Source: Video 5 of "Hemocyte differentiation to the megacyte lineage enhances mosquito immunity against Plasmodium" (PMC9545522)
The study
The authors silence Cactus, a negative regulator of Toll signalling, by injecting double-stranded RNA into adult female Anopheles gambiae mosquitoes, and ask how this affects the hemocytes (blood cells) and their responses to bacteria and Plasmodium.

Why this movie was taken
It is the control (dsLacZ-injected) recording of hemocytes inside a living female; a companion movie shows a dsCactus female. Hemocytes were labelled by injecting Vybrant CM-DiI (red), a lipophilic dye taken up preferentially by granulocytes, a hemocyte class, and accumulating on intracellular vesicles. dsRNA was injected the day after the dye; four days later the females fed on a healthy mouse and were imaged 18-20 h after the meal. Legs and head were removed and the body was imaged through the cuticle by confocal microscopy (40x), with z-stacks at 1 µm intervals from the hemolymph to the midgut lumen. Single panel, red channel only; midgut not labelled. One stack per min; printed clock 0 to 1 h 20 min. Scale bar 30 µm.

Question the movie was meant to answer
How do labelled hemocytes look and behave over time in a control female, including their size, shape, movement and any contacts between them?

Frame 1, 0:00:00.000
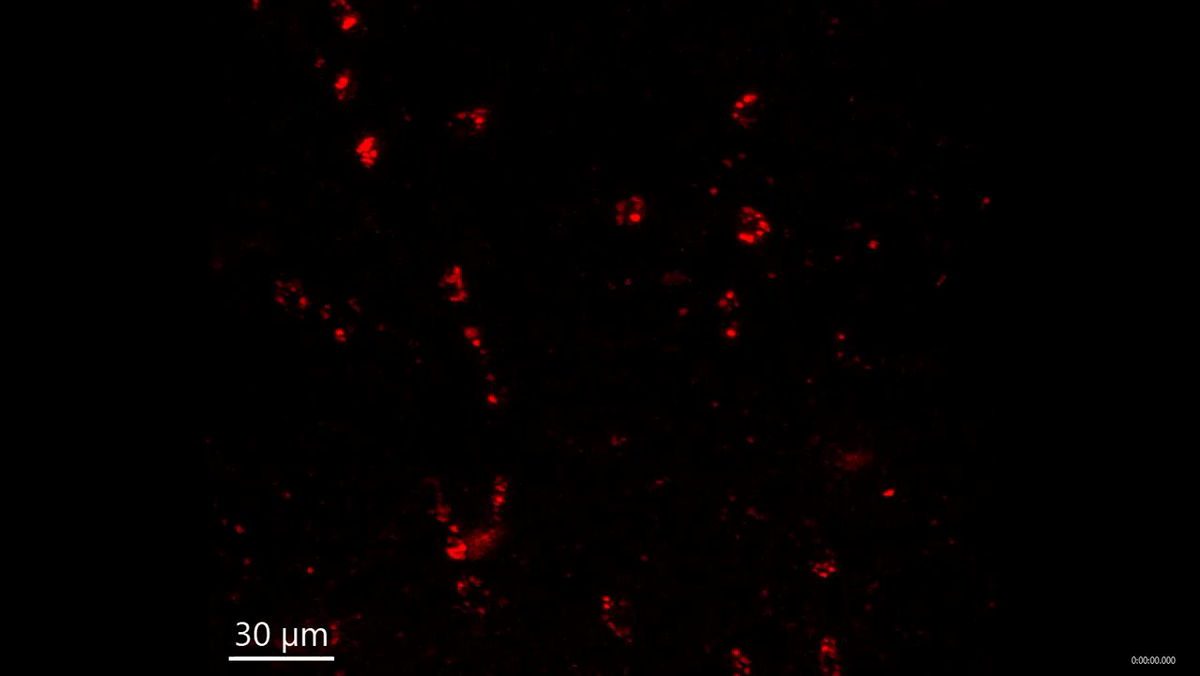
Granulocytes, the phagocytic blood cells of the mosquito, here sit mostly singly and apart in the body cavity of a blood-fed female. These cells either circulate in the hemolymph or attach to tissues; in uninfected An. gambiae about a quarter are attached, mostly to the abdominal wall and often along tracheae, with some on the midgut [PMC3660217], whose basal surface labelled hemocytes have been seen to patrol during infection [PMC7471008]. In this control, dsLacZ has no mosquito target, so Cactus should still hold the NF-κB factor Rel1 in check and keep Toll signalling low. The blood meal from a healthy mouse brings no parasite, but in other work feeding alone expands the gut microbiota [PMC5448818] and, in Aedes, raises hemocyte numbers [PMC3188524], so the cells are probably not fully at rest. The movie asks how they move, change shape and touch one another without Toll being forced on.

DiI has gathered on intracellular vesicles, so each granulocyte shows as a cluster of puncta roughly 8–10 µm across, some around a dark centre that is probably the nucleus. Most clusters are compact and well separated, with no large aggregate; the exception is a bright granulocyte lying against a faint, diffuse patch, with two trails of vesicles leading away from it. Elsewhere a few puncta line up in a string of about 20 µm, which could be vesicles inside a stretched cell or thin process, or debris; the unlabelled plasma membrane leaves this open. Scattered lone puncta may be cell fragments, shed vesicles or parts of weakly labelled cells. One frame cannot tell which cells are attached.

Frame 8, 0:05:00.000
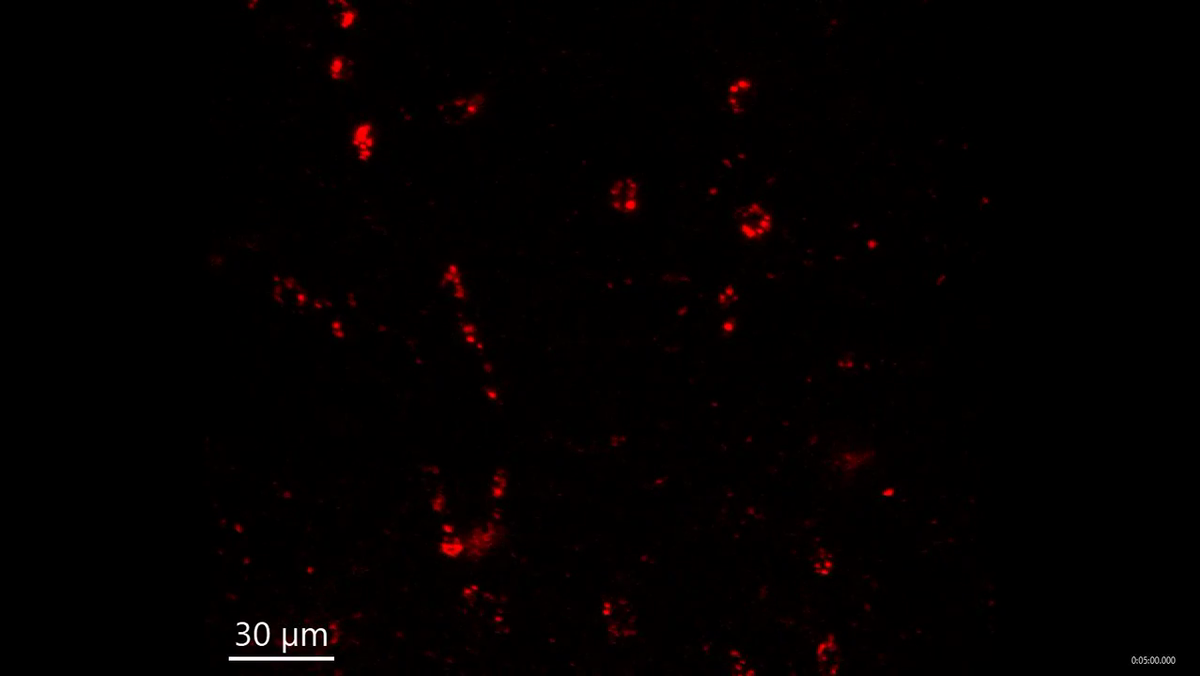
The granulocytes are mostly attached. Over five minutes nearly every one stays in view as the same vesicle cluster, whereas cells floating in moving hemolymph would be carried off between one-minute stacks. Five in the upper part of the field, spread over more than 100 µm, advance 4–5 µm in nearly the same direction. Four of them also keep the same pace: under about 1 µm per minute at first, then up to about 2 µm per minute near 0:05. Matching speed changes in separate cells are best explained by movement of a tissue layer beneath them, such as gut or fat body. Yet one rounded granulocyte among them moves only 1–2 µm and many lone puncta do not move at all, so these probably sit on another layer, and some crawling by individual cells remains possible.

Vesicles also rearrange within cells: that rounded granulocyte shows a clearer ring around its dark centre, and another cell's puncta narrow into line with the string beside it. The string keeps its order, which weakens the idea of loose debris, though one stretched cell or several in a row both remain possible. No cells visibly join or form an aggregate.

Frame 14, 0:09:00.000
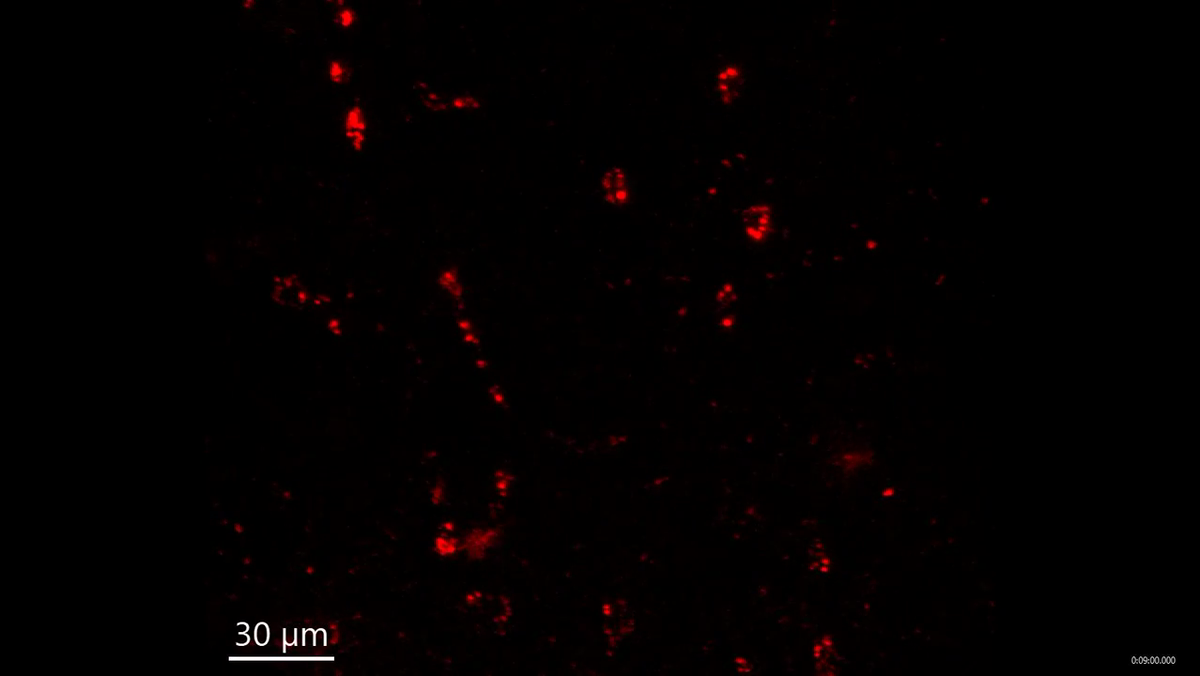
The granulocytes divide into two behaviours. Three in the upper field shift 3–4 µm together by about 7 min, then pause together. This synchrony favours a shared substrate, perhaps slow gut or fat-body movement, over independent crawling. But the two cells nearest one of them stay almost still, so that substrate does not carry every cell and some crawling remains possible.

One elongated granulocyte changes by itself: its far end advances about 6 µm while its rear gives way only about 1 µm, so its vesicle trail lengthens from roughly 13 to 17 µm. That looks like active spreading or protrusion, though tilting could contribute. The rounded granulocyte stays in place as its ring narrows into a cup, consistent with internal rearrangement or rotation.

The string, about 40 µm long with the granulocyte at its head, stretches slightly as its ends separate. It may follow a fibre or trachea. No new aggregate forms.

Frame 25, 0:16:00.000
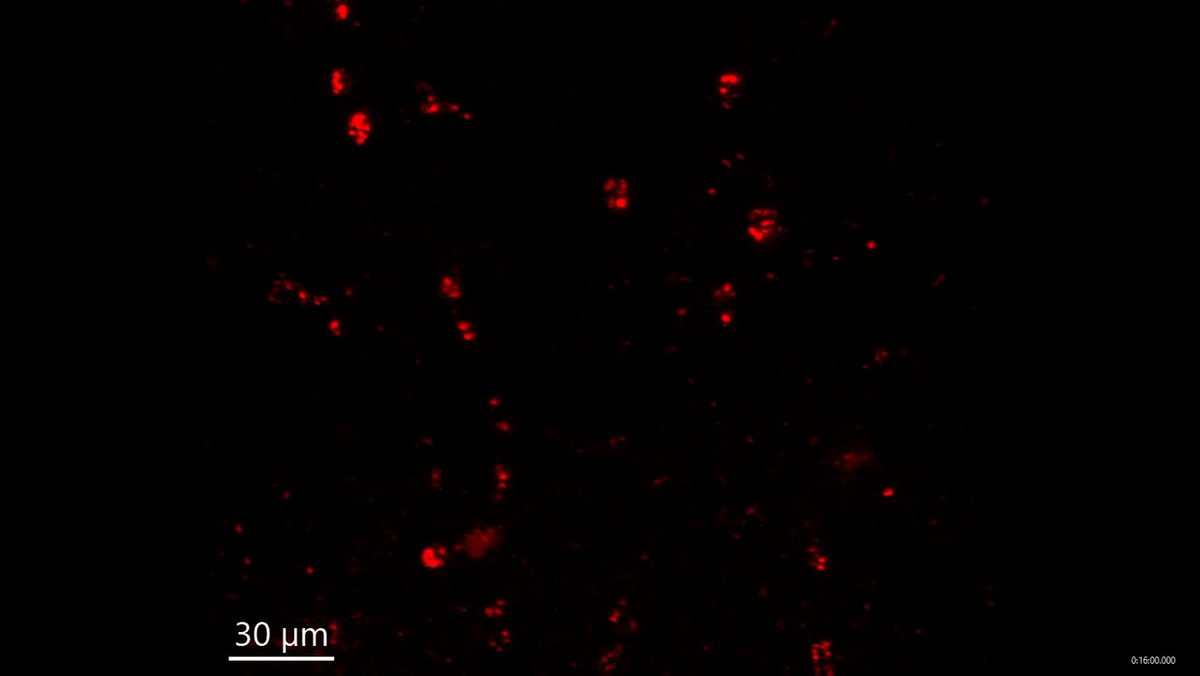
Some granulocytes now crawl and change shape on their own, while lone puncta nearby stay fixed, so their motion is not simply tissue drift. In the string, the two far puncta travel about 9 and 12 µm together, leaving a middle pair that stays put; the gap between them opens from about 8 to 20 µm. The earlier idea of one stretched cell is therefore weaker: the moving part is more likely a separate thin cell or fragment, perhaps following a fibre or trachea toward the granulocyte ahead, which it has not reached.

Beside the faint, diffuse patch, a granulocyte shifts about 6 µm away, draws in a satellite punctum and rounds up, probably by retracting a protrusion; whether the patch is a cell is unclear.

The upper-field granulocytes tell a mixed story. Two that lie more than 40 µm apart drift back 1.5–2 µm in step, partly retracing their earlier shift, as expected if a tissue layer beneath them is relaxing. A third returns faster, about 3 µm, and a fourth stays nearly still and rounds up, so individual movement probably adds to the shared one. The elongated granulocyte stops extending, and its brightest vesicles now lie in the end that had advanced, as if the cell body has followed its protrusion. No cells aggregate.

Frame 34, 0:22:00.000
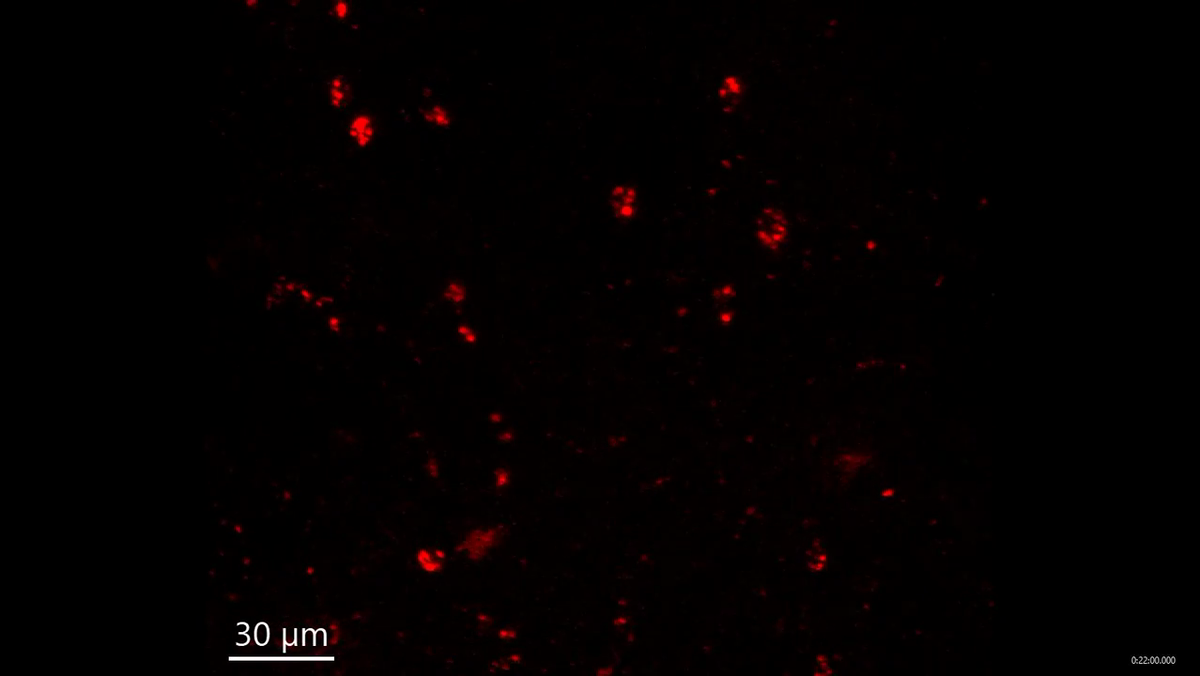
Attached granulocytes keep crawling at about 0.5–1 µm per minute, remodelling as they go. The elongated granulocyte finishes what looks like one migration step: its advanced end holds its place while its rear vesicles withdraw about 6 µm by 19 min to join the main cluster, leaving a compact cell. This is probably actomyosin shortening against adhesion at the front, though neither was labelled.

The largest granulocyte moves 3–4 µm, its vesicles reorganising into an oval ring. A weakly labelled cell spreads into a thin line about 12 µm long. The far puncta of the string close another 3–4 µm on the granulocyte ahead, more slowly than before, but stay about 12 µm short of it.

Several cells again share a heading, but they no longer keep step from minute to minute and their speeds differ, so a moving tissue layer explains less of this than of the first shift. Other granulocytes and lone puncta stay fixed, and one small cell beside the string moves the opposite way. A common guiding surface or cue is therefore also possible. No cells aggregate.

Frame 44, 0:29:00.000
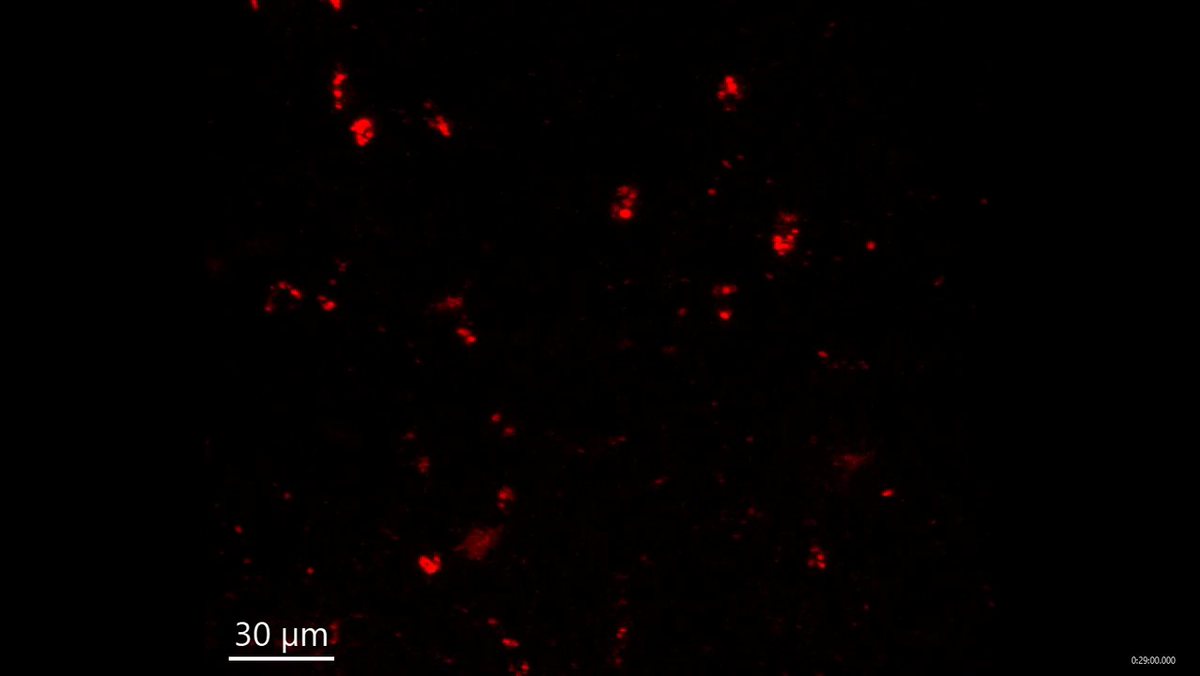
The granulocytes now crawl in different directions on a surface that holds still: the upper-field cells that earlier shifted together, and most lone puncta, barely move while the movers diverge, so this motion is the cells' own. The weakly labelled thin cell travels fastest, about 10 µm (roughly 1.5 µm per minute), back over ground it had crossed the other way between about 0:05 and 0:18. Both its ends move, so the whole cell is probably migrating rather than just extending a process.

The largest granulocyte advances about 4 µm the opposite way. Its vesicles first open into a clear ring, then crowd to one side, probably through repolarisation or rotation. The granulocyte ahead of the string turns out not to be waiting for it: it moves about 5 µm toward the diffuse patch, mostly after 24 min, while the patch stays unchanged. The string's far puncta stop advancing, so the distance between them widens.

At the string's other end, the head granulocyte flattens and shifts about 3 µm toward the middle pair, without visible contact. A separate curved vesicle chain parts, leaving a gap of about 9 µm, which suggests two cells or a shed fragment. No cells aggregate.

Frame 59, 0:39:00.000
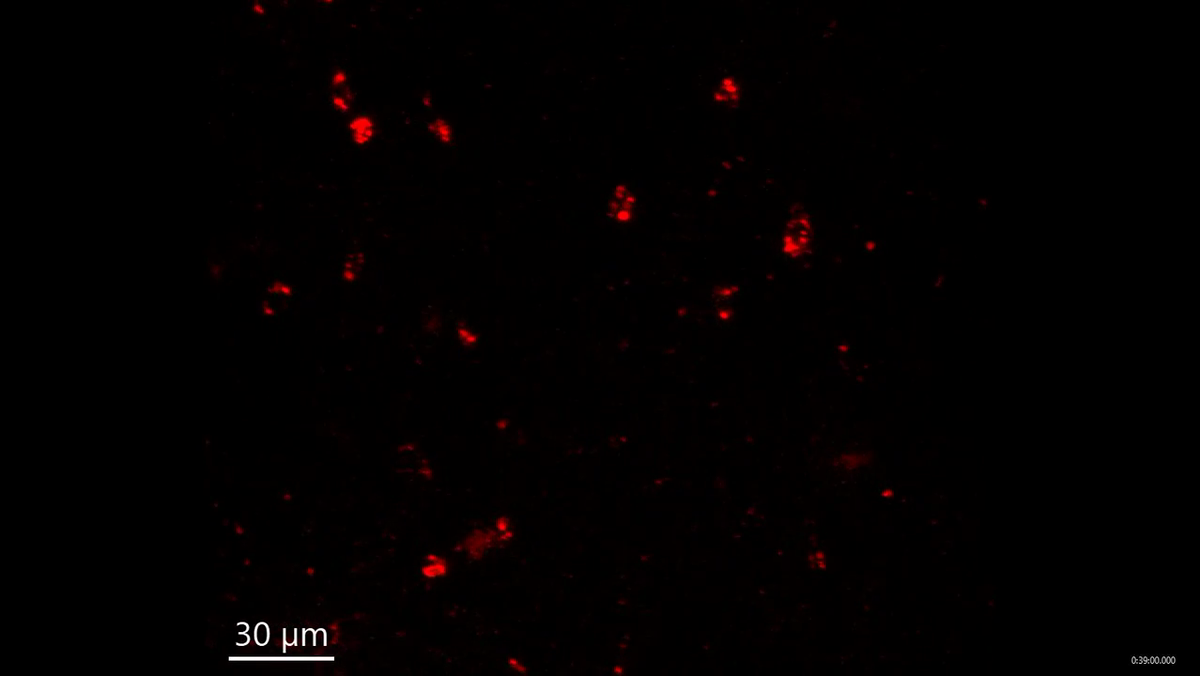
The granulocytes are still patrolling singly, and one now meets a neighbouring structure. The small cell that was approaching the diffuse patch travels a further 9 µm at a steady 0.9 µm per minute and ends against its edge, its puncta spreading along the border. The rounded granulocyte on the patch's other side opens into a ring and shifts 1–2 µm. The patch stays put, so this may be surface sampling rather than aggregation, and overlap at different depths remains possible.

The parted vesicle chain now looks more like two cells than a shed fragment: one part migrates about 12 µm away and gathers into a cluster, while the other stays and compacts. The largest granulocyte advances another 3 µm. After about 35 min, the bright end of the fast thin cell shifts 6 µm back toward its fainter puncta, perhaps a retraction or a turn.

The granulocyte at the head of the string fades to a blur while the middle pair beside it stays sharp, so it has probably left the imaged depth. Granulocytes near the edge of the view, stretched into thin vesicle lines, have been moving out of it. Several upper granulocytes remain anchored while their vesicles rearrange.

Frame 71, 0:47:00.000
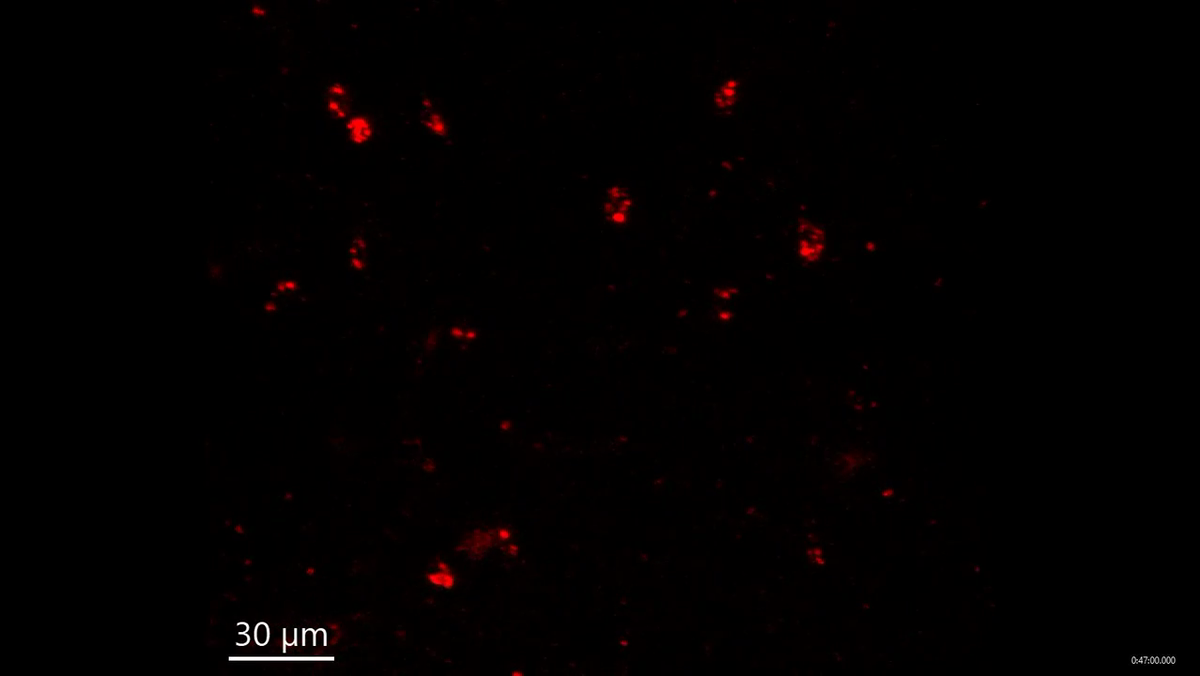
The granulocytes keep patrolling singly, and the fast thin cell now looks as if it has reversed rather than merely retracted. After its bright end moves back, the whole puncta group continues the same way, about 10 µm in 8 min, becoming a loose, dim cluster. Dispersal of its vesicles or a change of depth could explain the dimming.

The largest granulocyte moves about 4 µm, its vesicle ring closing into a compact cluster with one faint punctum behind, consistent with the body advancing over a thin rear. The lone punctum in front stays fixed, so this is not tissue drift. An elongated upper-field granulocyte slides 2–3 µm until its vesicles lie almost against its stationary round neighbour, a possible contact, although the membranes are unlabelled.

At the diffuse patch, the small cell does not settle or merge: its puncta shift 2–4 µm along the border and separate. The granulocyte opposite moves about 3 µm and its ring collapses into a wedge. This favours continued surface sampling over aggregation.

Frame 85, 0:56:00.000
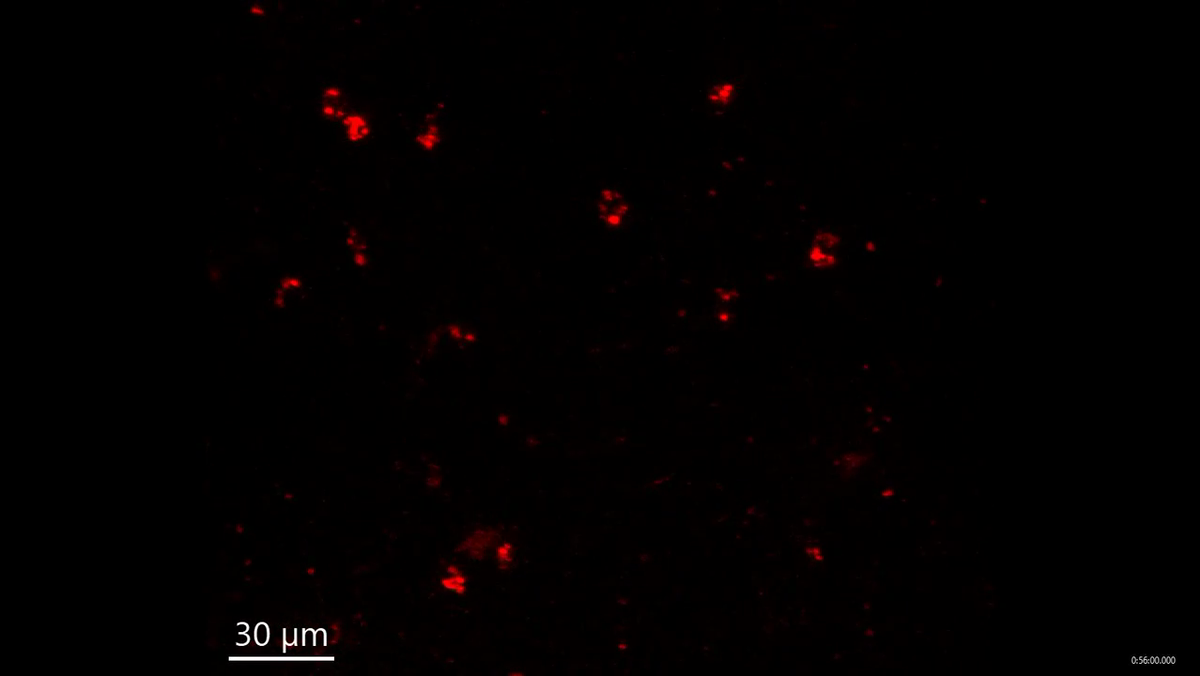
The granulocytes go on crawling singly, and their vesicle patterns cycle between open and compact as they move. The largest granulocyte covers about another 4 µm at a fairly even 0.4–0.5 µm per minute toward the lone punctum, which has still not moved. Its cluster reopens around a dark centre with the brightest vesicles on one side, probably from nuclear and cytoplasmic repositioning or rotation.

At the diffuse patch, the small cell draws its separated puncta into one compact cluster against the border. The opposite granulocyte advances about 4 µm, bringing the two to roughly 16 µm apart, without visible contact. The patch itself is unchanged.

The loose, dim cluster, probably the former thin cell, moves about 6 µm while its puncta keep a similar arrangement, so it looks like an intact migrating cell rather than dispersing vesicles.

The possible upper-field contact persists: both cells shift only 1–2 µm, and the gap between their vesicles narrows to between 1 and 2 µm while they stay separate clusters. No larger aggregate forms.

